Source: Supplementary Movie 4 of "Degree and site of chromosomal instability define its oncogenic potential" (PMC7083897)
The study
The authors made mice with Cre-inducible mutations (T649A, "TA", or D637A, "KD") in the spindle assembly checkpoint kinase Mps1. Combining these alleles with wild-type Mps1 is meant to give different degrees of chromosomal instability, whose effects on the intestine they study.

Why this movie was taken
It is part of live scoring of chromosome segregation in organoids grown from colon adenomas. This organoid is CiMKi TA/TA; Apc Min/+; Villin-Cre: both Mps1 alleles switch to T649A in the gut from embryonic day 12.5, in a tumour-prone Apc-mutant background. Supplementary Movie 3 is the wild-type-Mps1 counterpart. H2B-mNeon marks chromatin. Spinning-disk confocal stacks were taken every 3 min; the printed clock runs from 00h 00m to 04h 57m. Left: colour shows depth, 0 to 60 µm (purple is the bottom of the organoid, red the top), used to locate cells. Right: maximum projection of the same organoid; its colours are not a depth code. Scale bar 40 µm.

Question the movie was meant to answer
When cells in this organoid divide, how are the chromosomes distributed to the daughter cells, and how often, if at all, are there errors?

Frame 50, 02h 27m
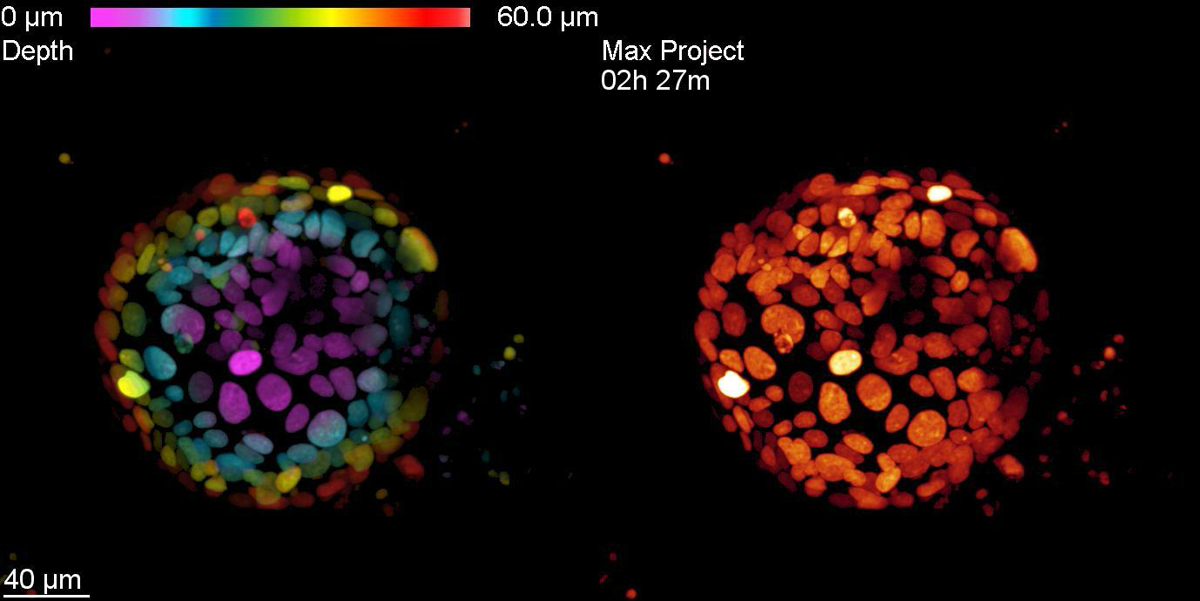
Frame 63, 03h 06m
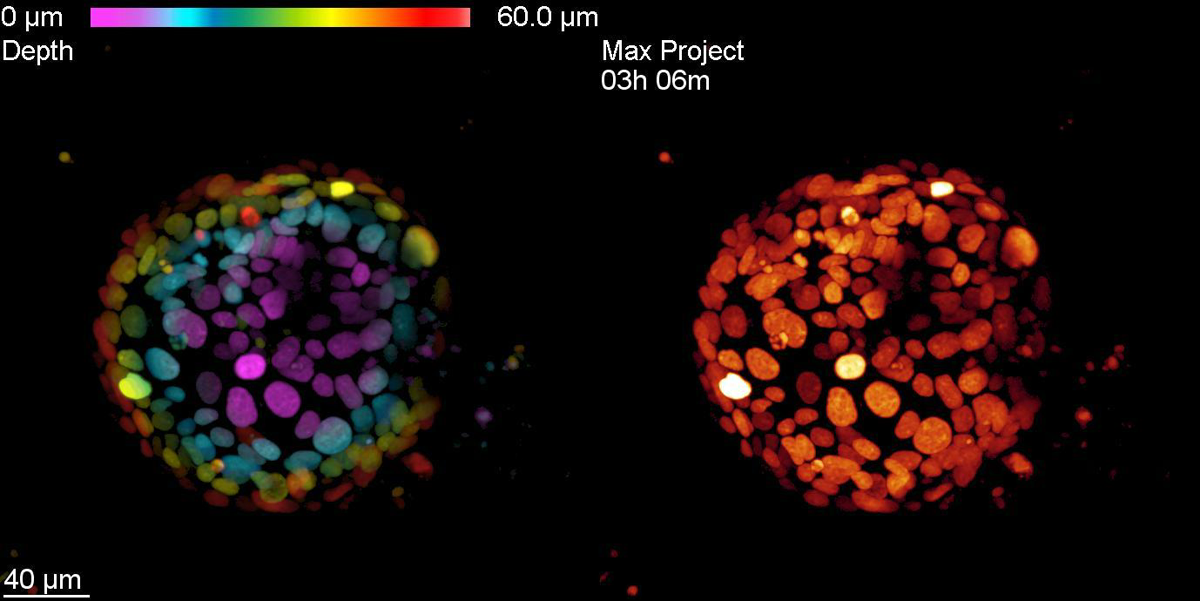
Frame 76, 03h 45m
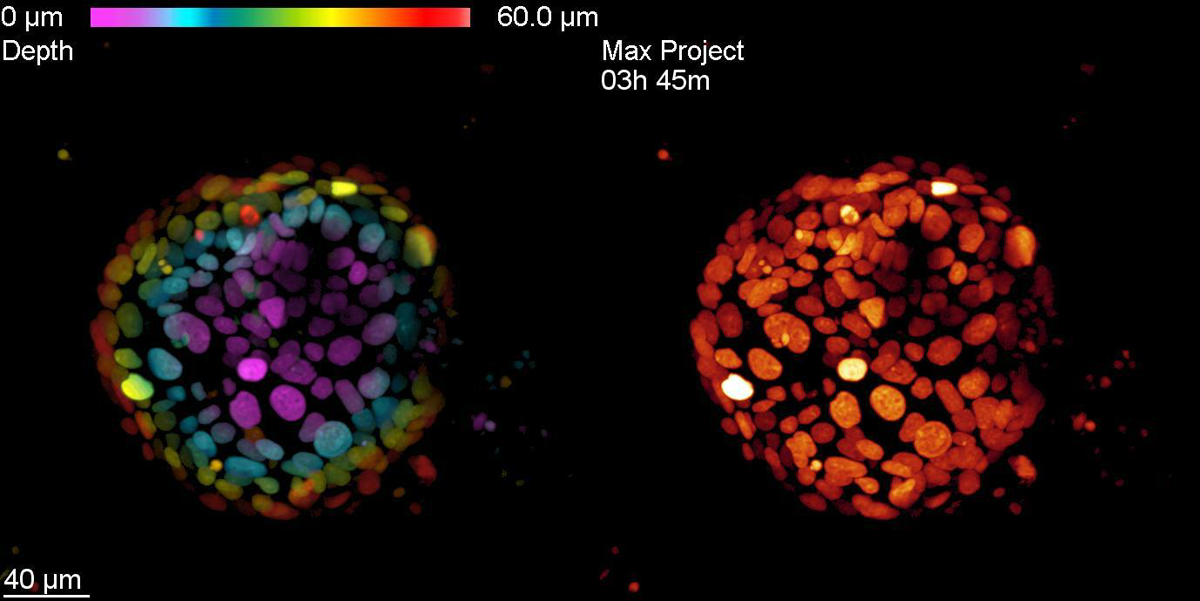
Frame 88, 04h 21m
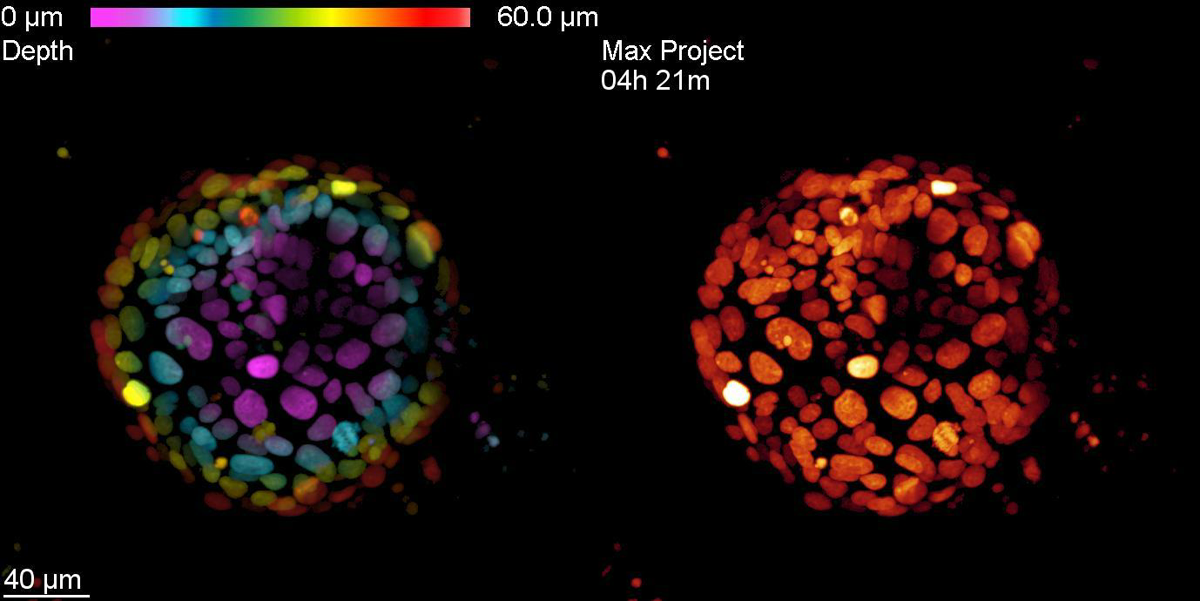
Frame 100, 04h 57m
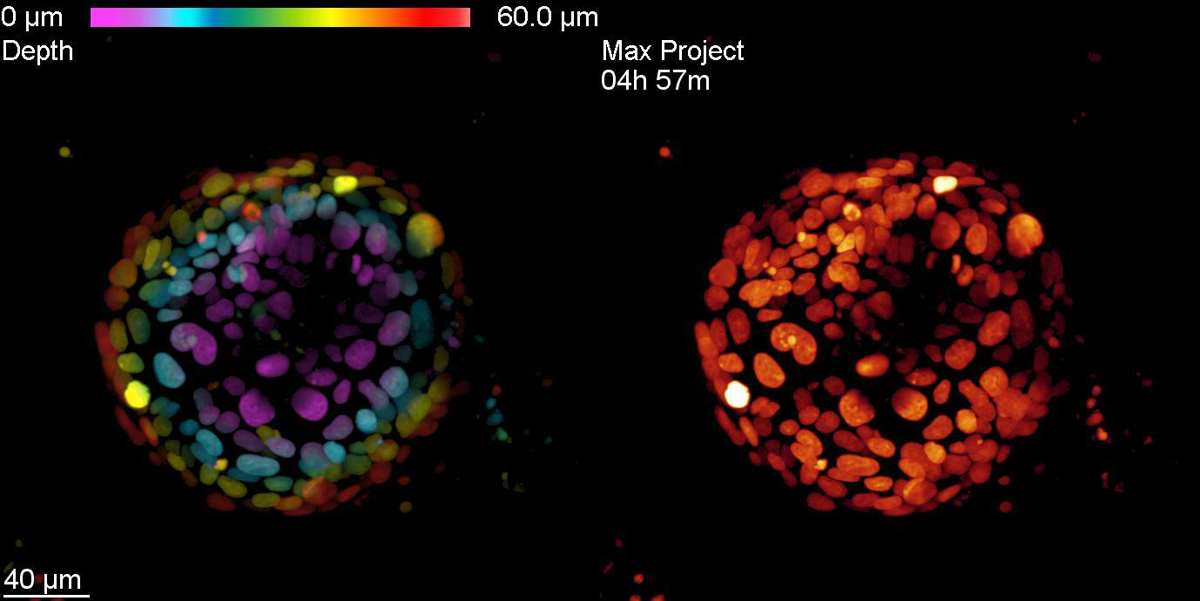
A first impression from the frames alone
An enlarged cell enters anaphase with chromosomes off both sides of its plate, yet leaves no visible micronucleus. Seen: a round nucleus about 17 µm across breaks up by 04h 00m. It forms a wide plate with a rod and a clump off opposite sides, is a striated oval at 04h 21m, and is two bright masses by 04h 24m to 04h 30m. A chromatin finger on the lower daughter is absorbed and both nuclei become smooth. Known: unattached kinetochores should hold anaphase through Mps1, and weakened Mps1 lets cells exit early. Inference: strays near the poles may join the nearest daughter whole, changing chromosome number without a laggard, bridge or micronucleus. Scoring micronuclei or laggards alone would then underestimate aneuploidy in this genotype. The size suggests extra chromosomes, but that is unproven.

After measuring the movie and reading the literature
One tumour cell divides before all chromosomes align
In a mouse tumour organoid with a weakened division checkpoint, one large cell started to separate its chromosomes about three minutes or less after some still lay off to both sides, and no separate small nucleus could be seen afterwards; this is a single case of an event already described in other cells with similar defects.

What cannot be said comes first. There is no kinetochore or spindle marker, no image between 3-minute frames, no DNA measurement and too few readable divisions. So neither missegregation nor its cause is tested. What follows describes one cell.

The event itself is mostly as reported. A large cell, nucleus about 16.5 µm across, breaks down around frames 81-82 and builds a plate about 13 µm long. At frame 87, the last view before anaphase, a rod reaches 9 µm from the plate midline on one side and a detached clump reaches 7 µm on the other. Both lie at the plate's depth; the neighbouring mitotic cell has a different depth colour. At frame 88 the chromatids are separating and lumps still project on both sides. I think the strays were still off the plate at anaphase onset (about 75%). Against that, off-plate chromatin on the right was shrinking rapidly before anaphase, and the rod may be joined to the plate by a thin line.

The ending was misread. A dim finger on the lower daughter points towards its sister from frame 89 to about 95. That is lagging-type chromatin, so this is not an error without a laggard. No separate body is visible to the end, but follow-up is only about 36 minutes and one daughter overlaps another nucleus. The daughters look equal in projected area, which neither shows nor excludes aneuploidy.

The counts do not support a claim about genotype. Clear off-plate chromatin on both sides just before anaphase occurs in 1 of 10 readable mitoses here and 0 of 7 in the wild-type organoid. This cell's mitosis was also long, 18-21 minutes, against mostly 9-15 minutes in its readable neighbours and about 12-18 in wild type, by visual reading. A large cell that congresses slowly is therefore a live rival to a checkpoint effect.

The source paper reports missegregation rates for these organoids (Fig. 3g) and shorter mitosis in TA/TA fibroblasts (Fig. 1c). I found no division into misaligned and lagging errors, though the Supplementary Figures were not available. The nearest result is Mps1-T676A in human cells, where anaphase begins with misaligned and lagging chromosomes. Low micronucleus formation from misaligned chromosomes is also published. The same paper found more micronuclei under Mps1 inhibition, and a review cites the opposite ranking. What remains is one clear example in a new tissue.

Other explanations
1. The strays aligned or bioriented in the unseen 3 min and segregated correctly. For: right-side chromatin falling from 294 to 79 px, equal-looking daughters. Against: rod hardly moved (9.9 to 9.1 µm), lumps on both sides at f88. About 20%.
2. Strays belong to the overlapping mitotic neighbour. Against: different depth colour and position. About 2%.
3. Long arms of aligned chromosomes. For: the rod seems joined to the plate by a thin line. Against: clump detached, rod tip 9 µm out. About 20% for the rod, 5% for the clump.
4. Large, possibly polyploid cell with slow congression; size rather than Mps1 the main cause. For: among the largest dividing nuclei and the longest or joint-longest prometaphase. No large dividing WT cell to compare. Not excluded, about 30% as the main cause.
5. A micronucleus formed but is hidden by projection, overlap or resolution. About 20%.

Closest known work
Nearest: PMC2408436 (opened). U2OS cells with Mps1-T676A start anaphase with misaligned and lagging chromosomes; 58% of missegregating cells have both. Same event, with a mutant I infer to be equivalent to mouse T649A. Left as new: one example in a mouse colon adenoma organoid, with no visible micronucleus for 36 min.
PMC10035514 (opened): misaligned chromosomes persisting to anaphase are a major CIN source and form micronuclei less often than laggards or bridges. This already measures the first reader's main inference. It also counts against extending it to weak Mps1: there, Mps1 inhibition gave MORE micronucleated cells than CENP-E inhibition.
PMC9300461 (opened): low Mps1 inhibitor gives misaligned and lagging chromosomes in anaphase; chromosomes behind poles err most; aneuploidy also mapped in intestinal organoids.
PMC10082326 (opened): review citing work where misaligned chromosomes missegregate without lagging but have the HIGHEST probability of forming micronuclei; the literature disagrees.
PMC9066052 (opened): ensheathed misaligned chromosomes delay mitosis and promote micronuclei; contrary outcome.
PMC7618924 (opened): misalignment and micronuclei in live embryos; different system.

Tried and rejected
- Linking the event to genotype by count: 1 of 10 versus 0 of 7, uninformative.
- Daughter inequality by integrated signal: rejected; a maximum projection with a nonlinear colour table cannot give DNA content.
- Ranking nuclear size across mitoses: segmentation leaked for many cells; one other TA/TA nucleus gave a similar area (1,006 px, probably leaked), so 'largest' was reduced to 'among the largest'.
- Automatic mitosis detection: mostly drift and overlap; mitoses were found by eye.
- Finger as the polar rod: unlikely, it faces the sister nucleus.
- Strays as the neighbour's: rejected by depth colour.
- WT divisions missed in a check were re-found; one WT cell (w6) was seen only face-on and ended as one visible nucleus, one (w4) was surrounded by debris and one (w3c) overlapped; none of these three is counted as readable.

